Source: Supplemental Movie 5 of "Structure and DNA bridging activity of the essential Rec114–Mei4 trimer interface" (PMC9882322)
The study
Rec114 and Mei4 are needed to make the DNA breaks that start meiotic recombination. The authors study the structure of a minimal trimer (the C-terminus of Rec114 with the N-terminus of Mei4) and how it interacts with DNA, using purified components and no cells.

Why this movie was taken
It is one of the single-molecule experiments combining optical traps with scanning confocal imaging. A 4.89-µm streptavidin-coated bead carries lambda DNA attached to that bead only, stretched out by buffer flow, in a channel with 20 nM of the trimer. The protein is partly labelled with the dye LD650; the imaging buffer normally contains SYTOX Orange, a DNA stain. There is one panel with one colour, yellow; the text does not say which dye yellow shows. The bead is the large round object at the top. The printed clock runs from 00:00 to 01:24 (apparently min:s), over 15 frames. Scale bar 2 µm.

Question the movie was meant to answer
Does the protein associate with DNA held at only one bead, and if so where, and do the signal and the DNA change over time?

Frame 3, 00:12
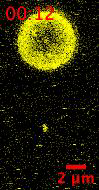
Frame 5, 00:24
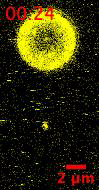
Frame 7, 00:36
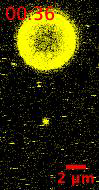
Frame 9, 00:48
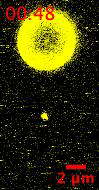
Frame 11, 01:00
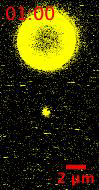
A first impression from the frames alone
Recruitment and shortening are out of step: the cluster gains protein first, travels later, and keeps travelling after its signal levels off. Seen in frames: the focus roughly doubles in signal between 00:06 and 00:24 but moves only about 0.2 µm. It then covers most of its roughly 2 µm approach between 00:24 and 01:12. After 01:00 its signal shows no lasting gain, yet it moves about 0.4 µm more. The bead's dim centre is still filling then, which argues against the solution running out of labelled trimer. Inference: a critical amount of protein may be needed before DNA is drawn in, after which bridges inside the existing cluster could capture DNA without net new protein. Display clipping, bleaching balanced by exchange, or a slow fall in flow could imitate this. The order of events is the less expected part, because a simple co-condensate should gain protein and DNA together.

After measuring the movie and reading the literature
Protein cluster mostly brightens while reeling DNA in
In one filmed DNA strand, a yeast protein cluster at its tip may brighten for about ten seconds before it visibly moves, but its later levelling-off is largely a display artefact, and one strand cannot show whether the delay means anything.

Three limits come first. This is one focus on one tether. The DNA is not shown. Raw counts, replicates and a wash-out, which would decide the matter, could not be had; none of the four other movies can test the timing.

The question is whether a Rec114-Mei4 cluster at a DNA tip collects protein first and pulls DNA later, and goes on pulling after it stops collecting.

The early half is seen but weak. Signal roughly doubles from frame 2 to frame 5 while the focus moves 0.19 of 1.88 µm. Position fits a pause of about ten seconds, then steady movement, better than a straight line. But whether protein leads shortening depends on the assumed spot width (p = 0.02 to 0.12), in frames chosen after looking.

The late plateau is largely made by the display. It clips at about four to five photons per pixel, clipped pixels grow from 1 to 35, and simulated spots whose photons double brighten by only 13% in the core. Wider measures rise over frames 9-14 in three of five forms at 2.3 to 3 standard errors; the core and the noisy large box do not rise significantly.

Some measurements go against simple co-growth. Strictly after 01:00 the gain over frame 11 is only about 1.5 SD, and frame 12 dips. In frames 6-8 the signal is flat or falling while the focus moves 0.54 µm, and shortening runs ahead of protein in frames 8-10 and 12. Bleaching or scatter could do this; so could capture of DNA inside the existing cluster. The movie cannot say.

The cause of the slow start is untested. Mechanics can supply one: DNA near a tip in flow is slack, and a polymer model gives 0.27 µm of shortening for the first micrometre absorbed per arm, and more than twice that later, but only if absorbed DNA keeps its drag. A protein threshold is possible and not needed.

The paper reports that tips brighten and move against flow 'coincident with' the signal, in nine of 12 trials in the published version for the brightening. Fig. 5i appears to show this event, with the smallest step first. Single traces in Fig. s10c vary widely. It does not compare rates in the passages and figures I saw.

The order is known elsewhere: SMC clusters form before measurable compaction, and a ParB multimer draws in DNA without apparent growth. What is left is, at most, one possible instance of a known lag.

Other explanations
1. Critical protein amount needed before DNA is drawn in (about 10%). For: hinge in position; SMC clusters precede compaction. Against: lead only p 0.02-0.12; slack-tip mechanics can give the same shape. Untested: replicates, DNA stain.
2. DNA captured inside the existing cluster without net new protein, for part of the time (about 15%). For: frames 6-8; ParB precedent. Against: late rise in unclipped measures. Bleaching near 0.01/s, measured by the authors on another focus, could hide about 20 photons of recruitment in those 12 s (my estimate), so flat signal need not mean no recruitment. Untested: wash-out.
3. Slow fall in flow (about 5%). Not excluded: the bead's fitted centre moves only about 0.13 µm, confounded by its brightening halo, and the trap is too stiff (about 0.3 pN/nm) for flow changes to show, by my estimate.
4. No real early lag, only tip jitter and photon noise (about 40%; compatible with the best explanation). For: p up to 0.12, one event, post hoc frames. Against: position BIC prefers a hinge.
5. Labelled protein running out: against, bead centre signal rises 149 -> 163 in frames 11-14.
Figures overlap and do not sum to 1.

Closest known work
NEAREST: PMC4725763 (opened), B. subtilis SMC on flow-stretched DNA: 'Cluster formation occurred before measurable DNA compaction'; non-zero lag read as cooperativity; cluster intensities rise; existing clusters contribute to compaction. Same: cluster first, shortening later. Differs: protein, several clusters along DNA, quantum-dot end label, many molecules. Left as new: only that the same order may occur in one Rec114-Mei4 event.
PMC11317135 (opened), ParB: a single multimer at parS draws DNA in 'without apparent expansion', in 12 of 13 two-step tethers for the two-step pattern. Same: shortening without visible protein growth. Differs: DNA held between beads, sequence-specific.
PMC7932698 (opened), HP1α: compaction starts at the low-tension free end; protein gain modelled against compacted length.
PMC6433461 (opened), ParB: in flow-stretch, condensation is restricted to the free end by the force gradient.
PMC13168374 (opened), ComEA bridging gives sub-pN pulling; no matched time course in passages read.
PMC10393192 (opened): published version of the source.

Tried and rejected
Core intensity (r=3 px) as protein measure: clipped. 23-px box: noisy from passing protein, late slope not significant. Clipping-aware fits and simulated photon calibration: depend on spot width, so three widths run. Bead centre as flow gauge: halo bias and stiff trap. Movie 2 automatic tip track: fell on beads. Correlation of r about 0.9: weak evidence, since both series trend. Frame 15 (focus gone, bead about 5 px higher) left out as a separate event. My first draft called the co-growth continuous; frames 6-8 speak against that word and it is withdrawn.

